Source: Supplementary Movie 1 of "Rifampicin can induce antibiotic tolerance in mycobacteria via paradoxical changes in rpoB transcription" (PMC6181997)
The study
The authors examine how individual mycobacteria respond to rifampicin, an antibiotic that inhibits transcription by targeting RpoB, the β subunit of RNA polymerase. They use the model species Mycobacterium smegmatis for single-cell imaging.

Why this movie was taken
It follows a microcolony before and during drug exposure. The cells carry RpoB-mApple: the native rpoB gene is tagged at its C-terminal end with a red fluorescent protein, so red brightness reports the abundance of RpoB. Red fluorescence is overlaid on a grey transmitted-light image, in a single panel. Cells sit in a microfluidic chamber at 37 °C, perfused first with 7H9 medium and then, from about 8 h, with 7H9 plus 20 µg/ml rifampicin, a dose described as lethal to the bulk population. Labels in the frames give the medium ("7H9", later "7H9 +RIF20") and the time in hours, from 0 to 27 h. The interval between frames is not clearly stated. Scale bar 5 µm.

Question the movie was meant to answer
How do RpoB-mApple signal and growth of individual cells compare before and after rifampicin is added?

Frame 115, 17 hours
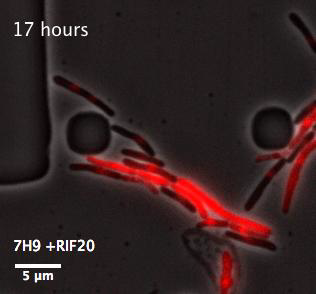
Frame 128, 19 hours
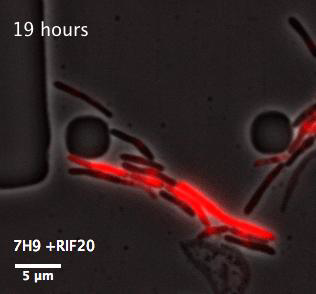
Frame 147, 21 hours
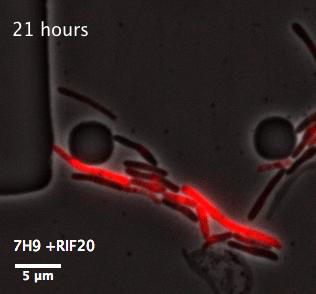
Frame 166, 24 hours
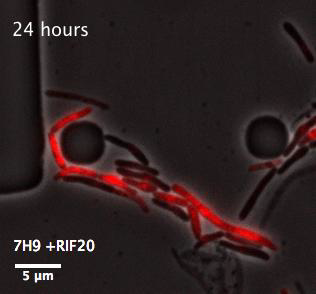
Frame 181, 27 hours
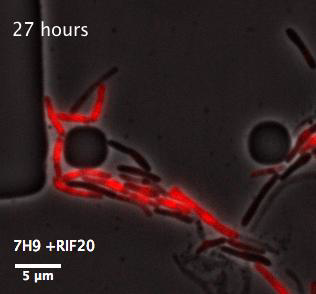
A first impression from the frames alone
One lineage moves from slow elongation to accelerating, apparently dividing growth in continuous 20 µg/ml rifampicin. Seen: one RpoB-rich cell end becomes a free tip, lengthens past a stationary arrested cell, reaches the wall, and forms a hinged chain around the pillar by frame 181. Earlier notes estimate about 6.5 to nearly 30 µm, with doubling shortening from about 5 to about 3 clock hours. Neighbouring RpoB-rich cells stall, dim or lyse in the same medium. Inference: a stepwise escape on top of RpoB accumulation, which could be a resistance mutation, drug efflux or modification, or heritable tolerance. The gradual acceleration leaves these possibilities open.

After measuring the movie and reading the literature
Late growth speed-up of bacteria under rifampicin
About 30 hours after the rifampicin label appears, one of seven RpoB-rich units in view speeds up from slow lengthening to near drug-free growth and keeps dividing, but the movie cannot show whether the bacteria changed or the drug weakened.

What cannot be tested comes first: the drug in the chamber late in the movie, the rpoB sequence and re-challenge. The cause is therefore open.

Most cells here stop growing when rifampicin arrives, while a few fill with RNA polymerase and lengthen. That is the paper's own result. The question is whether a survivor later changes gear.

One does. Of seven RpoB-rich units I could separate near frame 150, one speeds up. Its total length goes from 5.8 µm at frame 116 to 33.5 µm at 181, with new tips, hinges and at least five segments. It doubles in about 42 frames early and 17 late. The founder doubled in about 14 frames without drug, so late growth is about 85% of the drug-free rate. An automated red area shows the same change, but 6-9 frames later than my hand trace, and a smooth curve fits nearly as well as a break. The acceleration is secure; its sharpness is not.

The first reader's hours need correcting. The label advances 9 minutes per frame, while Methods, Supplementary Fig. 10 and Movie 2 imply 15. Doubling then shortens from about 10.6 to 4.2 h, about 29-32 h after the rifampicin label.

That timing matters because rifampicin perfusion is stated to last 30 h, and the movie runs past 37 h. In Movie 2, both sub-lineages of one surviving group also lengthen late, best estimate 26.5 h. Similar timing in two movies hints at the chip. But the neighbours speak against a general easing: a long bright cell stays slow and half lyses, another cell lyses, the mid cell brightens without clear lengthening, and three dim cells do not clearly grow. Movie 2's estimate also precedes 30 h. After counting, I put delayed phenotypic recovery of a tolerant lineage at 40%, weaker drug at 35% and a resistance mutation at 13%. These are judgements, not measurements.

The paper shows daughters that resume growth in drug within about 16 h, unpredicted by size or RpoB, and first lags of a few hours. Its figures for this experiment that I viewed stop by about 16 h of drug. Late regrowth of rpoB mutants (PMC7677009) and regrowth after washout (PMC8433163) are known. What remains is a late, unplotted acceleration in one lineage, echoed by one group in a second movie: a new case of a known kind.

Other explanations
1) Drug pressure easing late (perfusion ending or drug inactivated), about 35%; I favoured this in the first version and lower it after counting neighbours. FOR: Methods say rifampicin 'continued for 30 h', while the movie runs to 37.25 h after the label change; acceleration at 28.6-32 h; near drug-free rate; mid-cluster red reverses from 81 to 142. AGAINST: 6 of 7 RpoB-rich units do not speed up; lysis continues; Movie 2's point estimate, 26.5 h, precedes 30 h; label stays RIF20; bulk rifampicin was still about 20-22 µg/ml at 36-48 h in M. smegmatis culture, so plain decay is weak. Arr inactivation remains possible.

2) Resistance mutation in this lineage, about 13%. FOR: one lineage in each movie, fast growth, de novo rpoB mutants known in rifampicin survivors. AGAINST: a rare event would have to occur in both filmed colonies at a similar time; those mutants became the whole CFU only from about 60 h. The paper's 24/24 and 6/6 wild-type RRDR sequences are from agar colonies, not these cells.

3) Gradual acceleration without a distinct event, about 9% as a sole account: smooth fit 0.047 against 0.024. This overlaps with the causes above.

4) Mechanical or optical (hidden length, focus, sliding), about 3%. AGAINST: about 24 µm gained after frame 148, new tips, unchanged break with 1 µm added.

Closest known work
Nearest: PMC6181997 (opened, source). Same cells and drug; RpoB-rich growers elongate, divide and some daughters resume. What is left as new: a later acceleration, seen in one lineage here and one group in Movie 2.
PMC7677009 (opened by search passages): M. smegmatis in 10x MBC rifampicin, killing to 36 h, survival to 48 h, regrowth 48-120 h as rpoB mutants, imaged from about 90 h. Same: late fast growth in drug with serial division. Differs: later, mutation shown, lineage not followed through the change.
PMC8433163 (opened by search passages): chip, 12 h rifampicin then deliberate washout; rare survivors regrow. Fits the drug-easing rival.
PMC4395326 (opened by search passages): Arr inactivates rifampicin in M. smegmatis.
PMC7242378 (opened by search terms, only references returned): abstract only, lepA mutants.
PMC13155453 (search result only): regrowth lag after another inhibitor.

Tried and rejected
Sharp break as an established fact: withdrawn, since a smooth quadratic is close (0.047 against 0.024) and the automated break is 6-9 frames later. General recovery of RpoB-rich neighbours: withdrawn, 1 of 7 speeds up. Duplicate frames or brightness jumps: not found. Burnt-in clock: rejected. Red rise in the 'arrested top cell' region: the lineage entering it. Whole-frame red rise 13.3 to 16.3: contaminated by cells entering. Movie 2 thresholded area: too blended, replaced by traces. Upper Movie 2 sub-lineage alone gives no tight break. Search for rifampicin stability in 7H9: nothing direct.

